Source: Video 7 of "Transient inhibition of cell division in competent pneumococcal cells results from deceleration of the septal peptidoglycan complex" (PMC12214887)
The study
The authors image fluorescently tagged cell division and cell wall (peptidoglycan) synthesis proteins in live pneumococci, with or without induction of competence, the transient state in which cells can take up DNA. They compare the dynamics of the different proteins.

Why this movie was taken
RodA is a transglycosylase that works with PBP2b in peripheral (elongation) peptidoglycan synthesis. Cells of strain R4867 make RodA fused to mNeonGreen from its native locus; the grey signal is this fusion. They were grown in C+Y medium to early exponential phase; no competence peptide is mentioned for this movie. Imaging was probably TIRF at 37 °C, with cells lying flat. Left: time sequence, one frame every 3 s, clock 0 to 237 s. Middle: average projection of the sequence (still image). Right: kymograph for the particle marked by the arrowhead, with time running vertically and position horizontally; a moving cursor links it to the film. Scale bar 1 µm.

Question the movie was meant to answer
Where is the RodA signal in the cells, and does it move over time, and if so how?

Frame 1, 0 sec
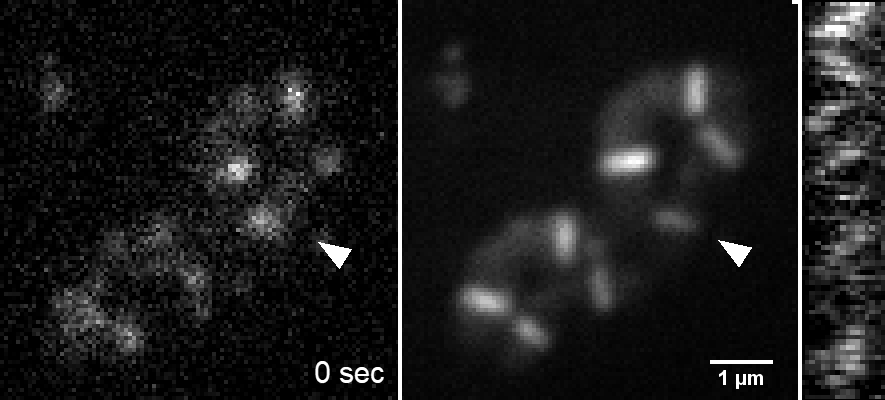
These pneumococci build their wall from narrow zones at midcell. From other work, RodA is a membrane enzyme that polymerises lipid II into glycan strands, which its partner PBP2b crosslinks into the existing wall. This peripheral synthesis lengthens the ovoid cell, while FtsW and PBP2x build the septum in the same region. Pneumococcus lacks MreB, so its elongation machinery stays at midcell rather than patrolling the cylinder. The experiment asks whether RodA stays put there, diffuses, or travels around the circumference, and so whether it behaves like an active synthase or tracks FtsZ treadmilling.

At this instant RodA is concentrated in a few uneven patches, with weaker signal spread between them. The average projection shows where it spends its time: in short bands, up to about 0.8 µm long, probably midcell zones crossing the cell width, plus faint arcs that may be membrane-diffusing RodA. In the marked cell, the patch covers only part of its averaged band, so RodA probably occupies the zone unevenly, though noise is high. TIRF sees only the ring's lower face. One frame cannot show motion, but slanted streaks in the full kymograph hint that some RodA moves along the zone.

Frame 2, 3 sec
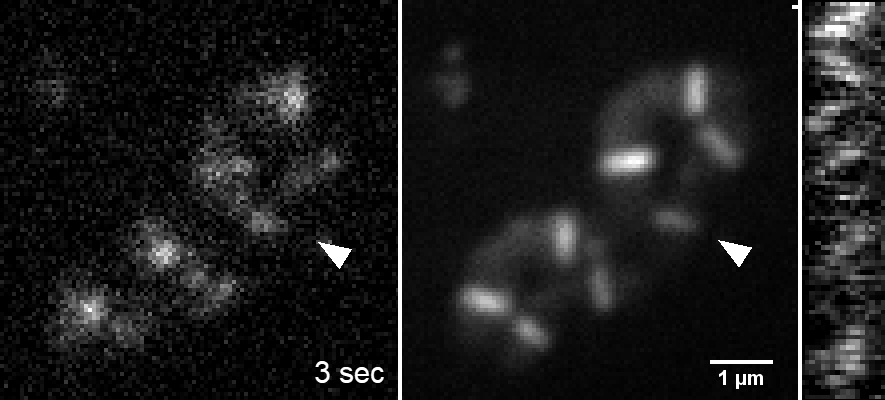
RodA is redistributing within and around the midcell zones faster than a slow synthase could carry it. In one zone of the upper group, the compact patch gives way within 3 s to a weaker, broader signal across the zone. In the lower group, a zone that was diffuse gains a bright patch near one end. Weak RodA signal also appears beside the zones, consistent with a membrane pool.

In earlier work, pneumococcal septal synthases moved at roughly 20 nm/s. If RodA moved similarly, it would shift only about 60 nm here, roughly one camera pixel, so these larger changes more likely reflect diffusion and exchange of RodA between the membrane and the zone. Noise and few fluorophores may add to them.

In the marked cell, the patch dims but stays in nearly the same place. This could be a bound or slowly moving subset, but one interval cannot show directed travel.

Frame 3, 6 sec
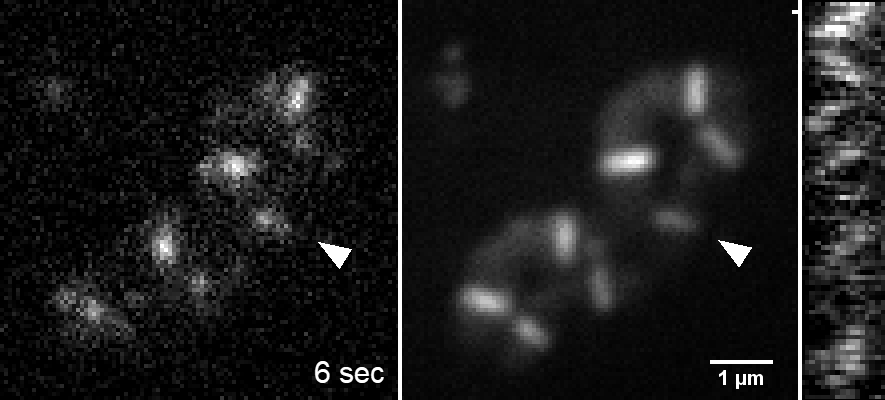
RodA is re-concentrating in the same midcell zones, so the zones seem to be lasting docking sites whose occupants turn over in seconds. In the upper group, the zone that lost its compact patch by 3 s has a bright one again and carries about half as much signal again, while the haze beside it hardly changes. Capture from the membrane is still likely, but the supply need not be the membrane next to the zone; it could be more distant RodA or the unseen part of the ring. In a neighbouring zone, weak signal near one end gives way to a small spot near the other, about 0.5 µm away. At roughly 170 nm/s this is too fast for a synthase, so exchange or diffusion is more likely than one travelling complex, with noise possibly contributing.

In the marked cell, RodA stays within about one or two pixels of its previous position and now has a weak tail along the zone. In the lower group, one patch elongates along its band and its peak shifts about 0.1 to 0.2 µm. Slow circumferential travel remains possible for these subsets, but neither shift clearly exceeds the frame-to-frame flicker.

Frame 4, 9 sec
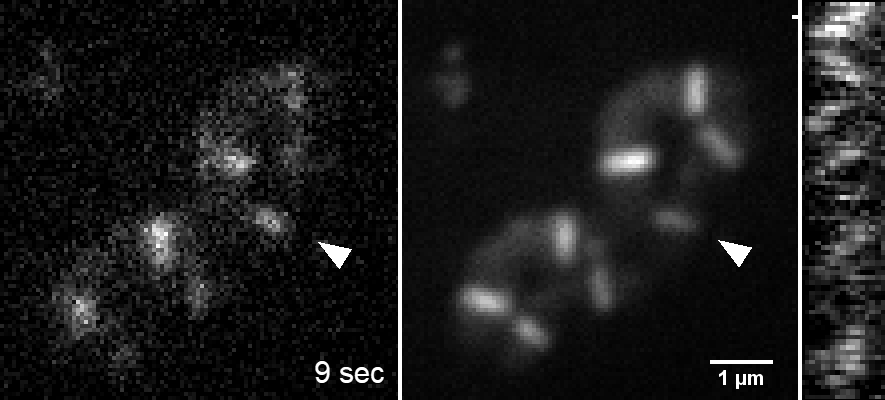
RodA occupancy drops in two zones of the upper group while its membrane signal becomes easier to see, the reverse of the last interval. The uppermost zone loses most of its bright patch. The neighbouring zone keeps a dimmer patch near one end, and faint RodA now spreads from its other end along the arc toward the first. The simplest reading is that RodA leaves the zones and diffuses in the membrane, or moves around the ring out of the TIRF field, though blinking and noise could add to the loss.

In the lower group, RodA in one zone spreads lengthwise along its band. In another, the peak shifts roughly 0.2 µm, probably too fast for a synthase and so more likely exchange.

In the marked cell, RodA persists and its centre moves about 0.1 µm toward the earlier weak tail. That would suit slow circumferential travel, but a one- or two-pixel step is still within flicker.

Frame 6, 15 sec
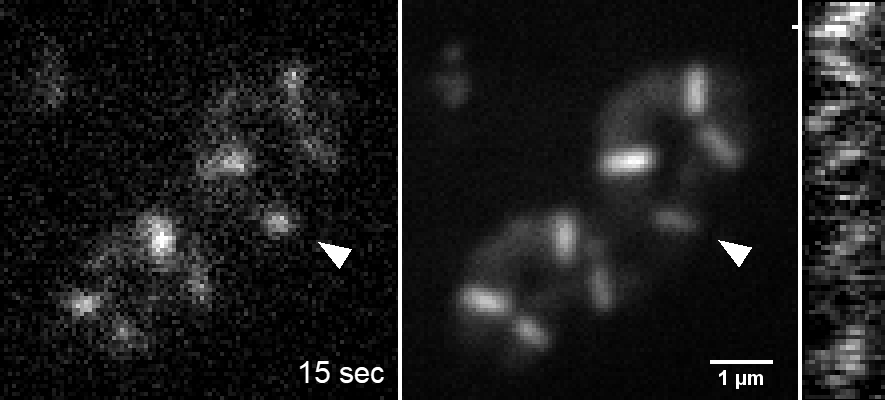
RodA in the marked cell has shifted toward the arrowhead end of its zone, as a complex working its way around the ring could, but not in even steps. At 12 s its patch dims and stretches into a two-lobed streak whose centre has not moved since 9 s. At 15 s it is compact again, about 0.13 µm nearer the arrowhead. Averaged over 9 to 15 s that is about 20 nm/s, the pace measured for pneumococcal septal synthases (about 22 nm/s, PMC6386697), and the kymograph's first streak slants across these rows. But the whole shift comes in one interval, at roughly 45 nm/s, so slow travel is possible while fading of one RodA group and docking of another beside it fits at least as well.

The other zones are still refilled faster than this. In the upper group, a zone nearly empty at 9 s holds a diffuse patch by 12 s and a thin line of RodA along its band by 15 s, while the uppermost zone regains signal. This reversibility argues against bleaching as the main cause of the earlier loss, and fits recapture from the membrane or return from the unseen part of the ring, with noise contributing.

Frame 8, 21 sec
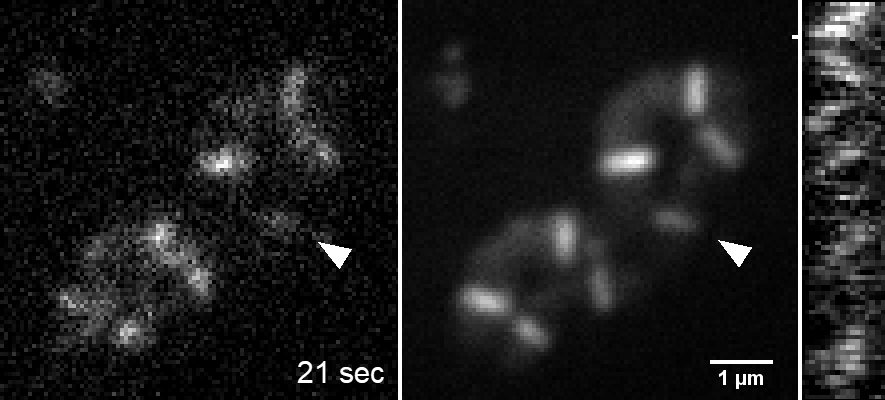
RodA in the marked cell has largely lost its compact cluster, which weakens the case for steady travel. The patch stays in about the same place at 18 s, already looser, and by 21 s only faint signal remains spread along the band. It fades near the middle of the averaged band, so dispersal or release into the membrane seems likelier than a complex rounding the cell edge out of the TIRF field, though noise or blinking may contribute. The run to 15 s was therefore short at best.

In the lower group, RodA occupancy changes unevenly. One dominant patch dims while its neighbour, bright from 18 s, becomes linked to it by a band of weaker signal, perhaps membrane RodA between zones. Another patch spreads out and largely disperses, while a zone that was diffuse at 18 s gains a compact patch by 21 s. Such opposite changes among neighbouring zones argue against uniform bleaching or focus drift and support local release and recapture, but direct transfer between zones is not shown.

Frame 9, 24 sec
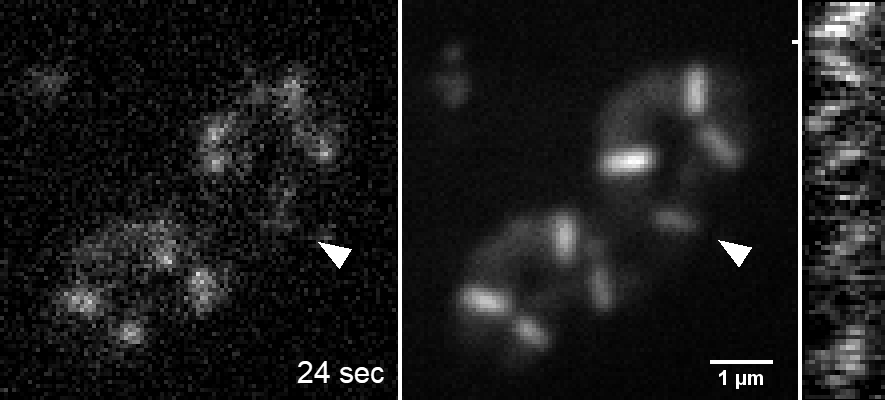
RodA is leaving some midcell zones for the surrounding membrane while others recapture it. The brightest zone of the upper group loses its compact patch. A weaker spot remains near one end of the band, and another appears about 0.5 µm away, off the zone on the faint membrane arc. Covering that distance in 3 s would need roughly 160 nm/s, away from the division plane, so diffusing RodA is likelier than a synthase on its track. Noise could exaggerate how discrete the spot looks.

In the lower group, one zone's peak jumps about 0.4 µm to its other end as RodA becomes clearer on the adjoining arc. Its link to the neighbouring zone fades, a third zone regains a compact patch, and a fourth keeps its patch almost in place, as a bound or slow subset would.

In the marked cell, RodA is now only a faint streak running off the band, which modestly favours release into the membrane.

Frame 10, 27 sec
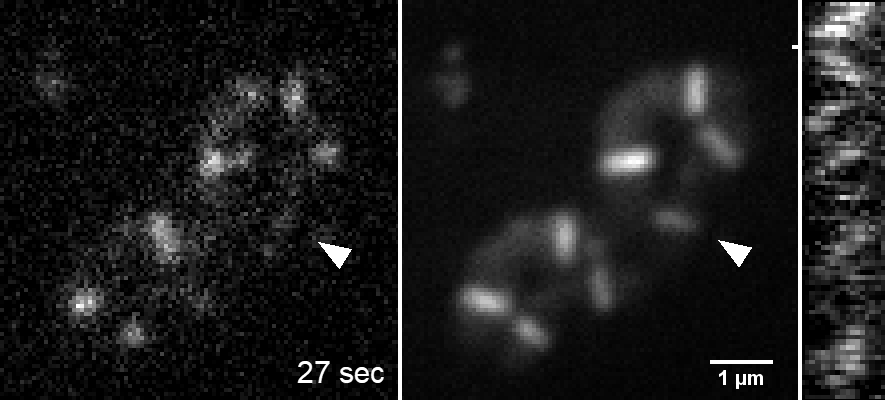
RodA is being recaptured at two midcell zones while a third empties, so each zone gains and loses enzyme largely on its own. In the upper group's brightest zone, RodA is again concentrated near one end, with a weaker arm along the band. The off-zone spot seen at 24 s has gone, but diffuse RodA remains along the membrane arc. This fits RodA in the membrane pool diffusing and docking, although the frames cannot show that the spot itself moved into the zone.

In the lower group, RodA spreads from one end to fill most of a band as the adjoining arc dims, again consistent with recapture. The neighbouring zone loses nearly all its patch within 3 s, too abruptly for a synthase moving at about 20 nm/s to clear the band. Release is likelier, with blinking possible. Another zone keeps RodA nearly in place, perhaps bound. In the zone beside it, the patch that appeared at 21 s has moved about 0.05 µm along its band in each frame, 0.1 µm in 6 s. That is near the pace of a synthase, though still too short to call a run.

In the marked cell, RodA stays faint and scattered, with no sign yet of a new directed run.

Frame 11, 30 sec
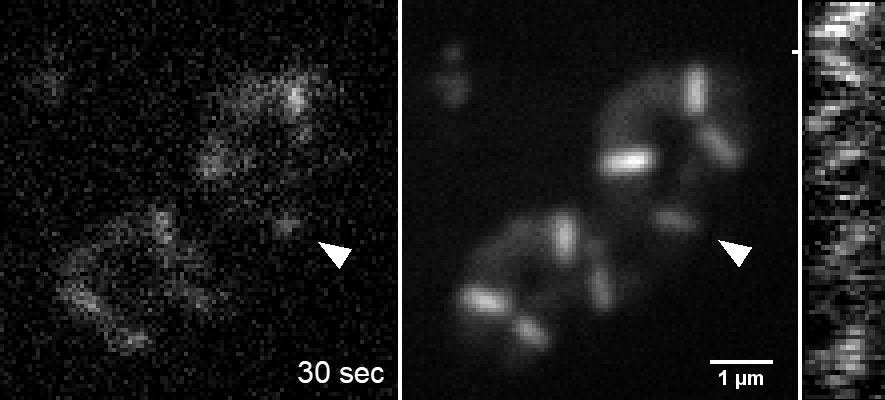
RodA has docked again at the marked cell's division zone. After about 9 s of faint, scattered signal, a compact patch reappears on the averaged band, about 0.2 µm from its middle toward the arrowhead end. A second slanted streak in the kymograph begins at about this row, so this may be the start of a new directed run, but later positions are needed to show travel. Since nothing compact was visible there at 27 s, recruitment from the membrane is likelier than continuation of the first run, although RodA could also have returned from the unseen part of the ring.

In the lowest zone of the lower group, RodA keeps moving away from the neighbouring zone, now about 0.18 µm along its band since 21 s. At roughly 20 nm/s in even steps, this is the best evidence so far for a bound complex travelling around a ring.

Elsewhere RodA is spreading out. The upper group's brightest zone dims to a diffuse patch, and in the lower group RodA now forms a nearly continuous line across two zones as the adjoining membrane arc becomes clearer, suggesting release. Signal falls across the whole field in this frame, so a slight loss of focus may contribute. In another upper zone, RodA is lost at one end and a weak spot appears about 0.4 µm away, too far for a slow synthase. The uppermost zone keeps its patch, probably a bound subset.

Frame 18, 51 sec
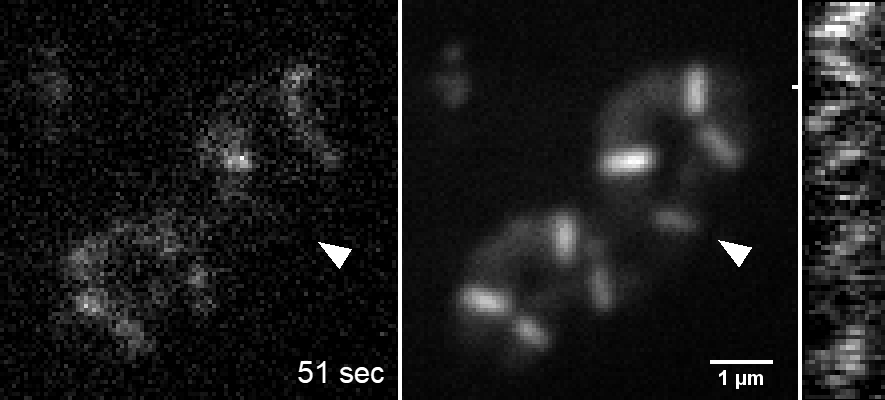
RodA in the marked cell now shows the clearest directed run so far. The group that docked at 30 s stays compact through most of this interval and moves away from the arrowhead end, covering about 0.3 µm by 45 s. That averages about 20 nm/s, despite some wobble and a stretched patch at 42 s, and agrees with the second kymograph streak. It suits RodA engaged in synthesis around the zone better than free diffusion. The direction is opposite to the shorter first run, so one complex steadily circling the ring cannot explain both. By 48 s only faint, spread signal remains at the far end, and by 51 s it is gone: RodA may have rounded the cell edge beyond TIRF or been released.

In the upper group's brightest zone, RodA shifts along the band at a similar average pace, but broad intermediate stages leave exchange possible. One lower zone fills strongly by 33 to 36 s, then disperses by 45 s, so membrane exchange continues alongside slow travel.

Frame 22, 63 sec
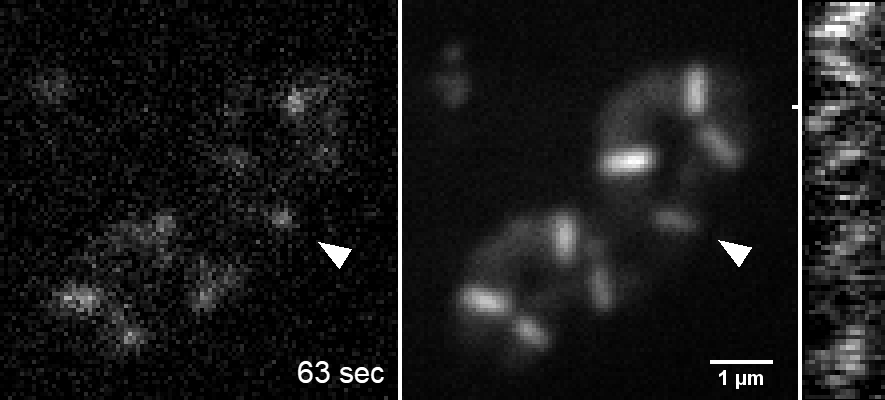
RodA has been recruited again to the marked cell's division zone. The zone holds only weak, spread signal at 54 and 57 s, then a compact patch appears near the middle of its band at 60 s and persists at 63 s, about 0.1 µm nearer the arrowhead end. Two positions cannot establish a run, and the step is within flicker, but a third kymograph streak starts about here and slants the same way as the first, opposite to the second. If it continues, successive RodA complexes in this zone take either direction, as expected if each picks its direction independently when it starts synthesis.

In the upper group's brightest zone, RodA is compact at 54 s, stretches toward the band's other end by 57 to 60 s, then nearly vanishes within 3 s. That abrupt loss again favours release, with blinking possible. In the lower group, one zone has lost its compact patch by 57 s and regains RodA by 60 s, so zones outlast their occupants.

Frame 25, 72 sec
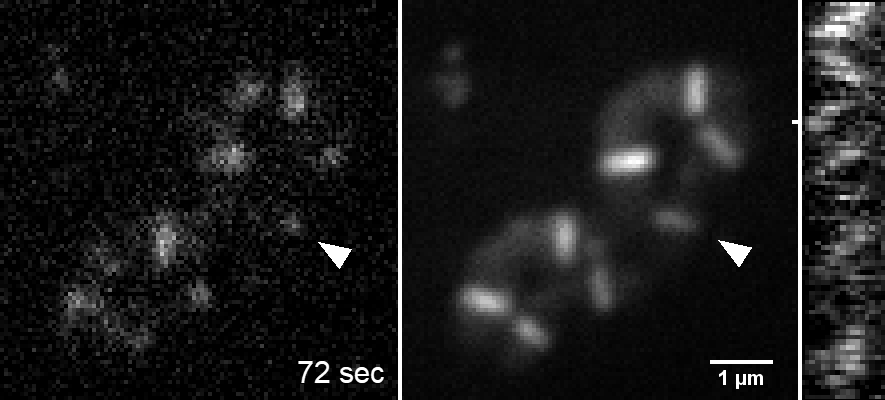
RodA in the marked cell is making a third directed run, again toward the arrowhead end. Its patch stays recognisable and advances along the band in small steps, about 0.2 µm between 63 and 72 s and roughly 0.3 µm since 60 s. That is near 20 nm/s, matching the earlier runs and the third kymograph streak. Repeated slow, one-way steps suit RodA bound to a synthesis complex better than diffusion. The patch dims as it nears the band's end, so RodA may be rounding the cell edge, or the cluster may be losing molecules. The opposite second run now makes direction look like a property of each complex, not of the ring.

Elsewhere, exchange is faster. In the lower group, RodA fills one zone's band within 3 s, dims, then recovers by 72 s. The upper group's brightest zone refills over 66 to 72 s, while RodA also appears on the adjoining membrane arc, off any zone, probably as part of the diffusing pool.

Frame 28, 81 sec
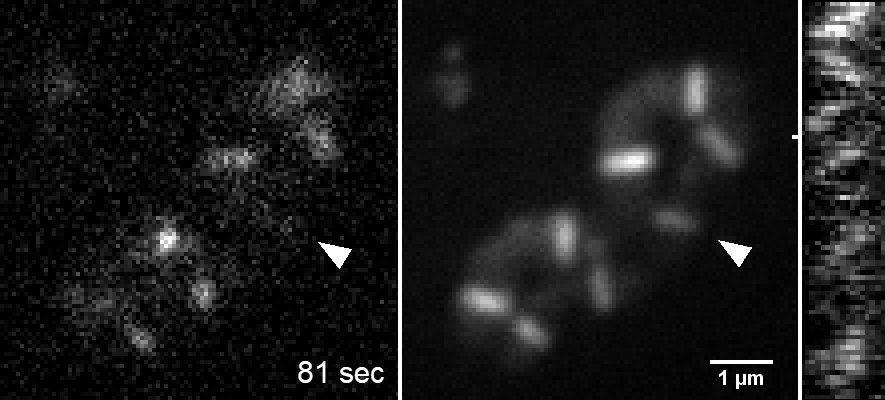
RodA's third run in the marked cell has ended. The patch is still compact at 75 s, at the arrowhead end of the averaged band and only about one pixel beyond its 72 s position. By 78 s it has largely gone, and at 81 s only weak scattered signal remains. Loss at the band's end suits a RodA complex rounding the cell edge beyond TIRF better than the mid-band fading of the first run did, but release or blinking would look the same.

In the upper group's brightest zone, RodA spreads onto the adjoining membrane at 75 s, then lies in a line along the band by 78 to 81 s as the off-zone signal thins, consistent with recapture. The uppermost zone does the reverse, its RodA becoming broad and diffuse at 81 s.

In the lower group, one zone empties while its neighbour acquires a compact patch; a hazy link at 75 s permits, but does not prove, transfer. The zone nearest the marked cell gains RodA that stays within about one pixel throughout, so not all persistent RodA is visibly travelling. The group's brightest patch does move: it tightens and shifts about 0.13 µm along its band between 75 and 81 s, near 20 nm/s, so travel may be starting there too.

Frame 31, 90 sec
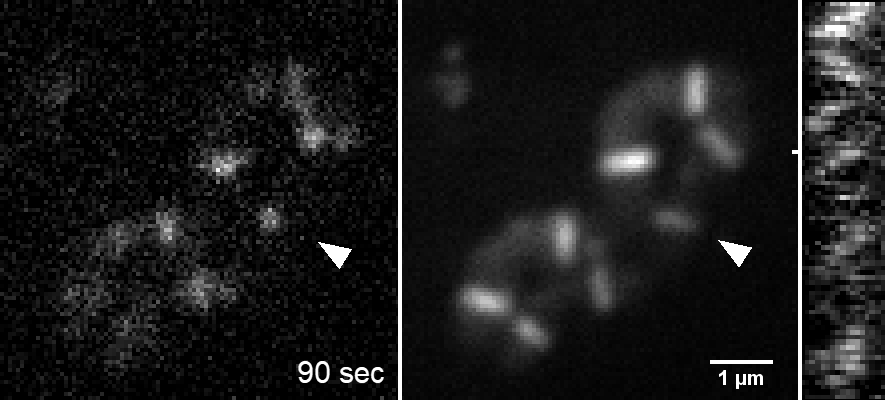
RodA has docked again in the marked cell's division zone, after a membrane phase that never settled. At 84 s RodA forms a loose cloud, broader than the averaged band, and by 87 s it has nearly gone, as expected if diffusing molecules pass without binding or bind only briefly. At 90 s a compact patch sits near the middle of the band. With nothing compact just before, recruitment is likelier than continuation of the third run. A further kymograph streak starts at about this row, but one position shows no direction.

Slow travel is now clear outside the marked cell. In the lower group, the bright compact patch that was shifting at 75 to 81 s crosses the middle of its band and by 90 s has covered about 0.3 µm, at close to 20 nm/s. It dims as it goes, as a bound complex losing molecules would. Around it the balance shifts toward release: RodA loses its compact patches in two other zones by 90 s while the membrane arc becomes clearer. Sharp RodA in the marked cell then argues against general defocus.

In the upper group's brightest zone, RodA's peak moves one way along the band, about 0.3 µm in 9 s. At roughly 35 nm/s with a broad, changing patch, travel and exchange may both contribute.

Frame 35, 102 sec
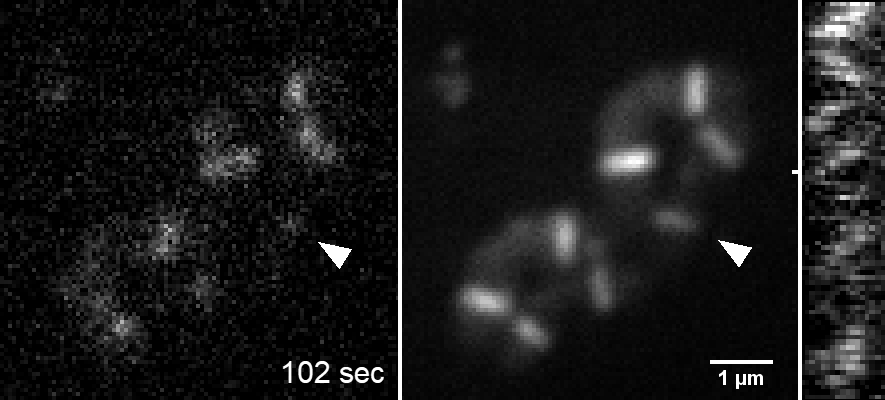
RodA in the marked cell is making a fourth directed run. The complex that docked near the middle of the band at 90 s moves toward the arrowhead end in every frame, covering about 0.35 µm by 102 s, and it follows the kymograph streak that began at docking. At about 30 nm/s this is faster than the earlier runs. In other work, pneumococcal septal synthases average about 22 nm/s and FtsZ treadmills at about 32 nm/s, both with wide spreads (PMC6386697), so speed alone cannot tell RodA engaged in synthesis from RodA following FtsZ. Steady one-way steps do argue for RodA bound to something that moves, rather than diffusing. RodA dims progressively and is barely detectable near the band's end, which could mean rounding the cell edge, losing molecules or bleaching.

Elsewhere, exchange dominates. In the upper group, RodA scatters along the membrane arc at 93 s, then the uppermost zone regains a compact patch by 96 s. The brightest zone spreads its RodA along the whole band by 99 s, and a cloud appears beside it on the arc at 102 s, probably membrane RodA. One lower zone, diffuse at 90 s, regains a compact patch by 96 s.

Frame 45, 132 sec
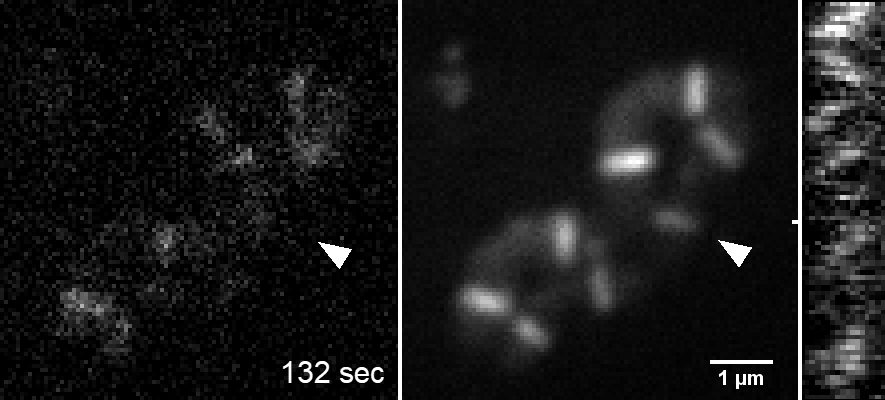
RodA in the marked cell does not start another clear run: the fourth ends, and later binding there looks brief. Faint RodA lingers near the arrowhead end at 105 s, and only a diffuse streak crosses the zone at 108 s. Weak signal then appears near mid-band at 111 s and has almost gone at 114 s. A compact spot sits at about the same place at 117 s and is already gone by 120 s. This RodA probably docked and let go within seconds, though a few bleaching or blinking molecules would look similar.

Elsewhere RodA stays put for longer. One lower zone gains a bright patch by 108 s, with a weaker one on the adjoining arc. The arc patch is gone by 117 s, while the zone patch stays bright to about 117 s, then dims. It drifts only about 0.1 to 0.2 µm along its band up to 132 s, under 10 nm/s. This RodA is probably bound but idle or slow, perhaps awaiting substrate or activation.

In the upper group's brightest zone, RodA concentrates by 123 s, then thins to a weak spot with off-zone signal on the arc at 132 s, as release would give. Lower zones still hold RodA, so bleaching is not the sole cause.

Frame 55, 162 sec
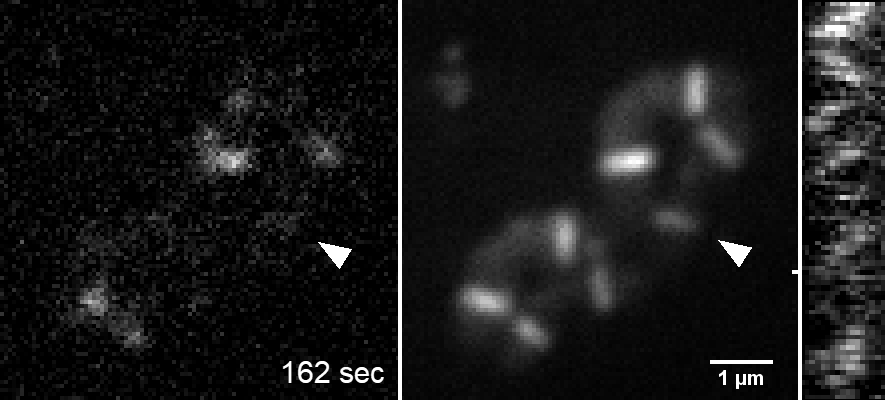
RodA in the marked cell is held near one end of its zone, then reappears further along, which may be a fifth, fainter run or a fresh docking. After the quiet period, a weak patch docks by 135 s toward the end away from the arrowhead and stays there to 141 s, dimming and spreading at 144 s. At 147 s RodA sits about 0.2 µm nearer the arrowhead, too far for one 3 s step at 20 nm/s, and only faint signal lies slightly further on at 153 s. The kymograph shows a slanted streak and the overall average is near 23 nm/s, but a pause and a jump fit release and re-docking at least as well as steady travel. By 162 s RodA there is weak and spread out.

One neighbouring upper zone also holds RodA that shifts about 0.25 to 0.3 µm along its band over 147 to 162 s, near 20 nm/s, as slow travel would give, though its steps are uneven.

Lower down, RodA disperses at 153 s as the membrane arc becomes clearer, then one zone recovers a compact patch by 162 s while another stays nearly empty, consistent with release followed by selective recapture.

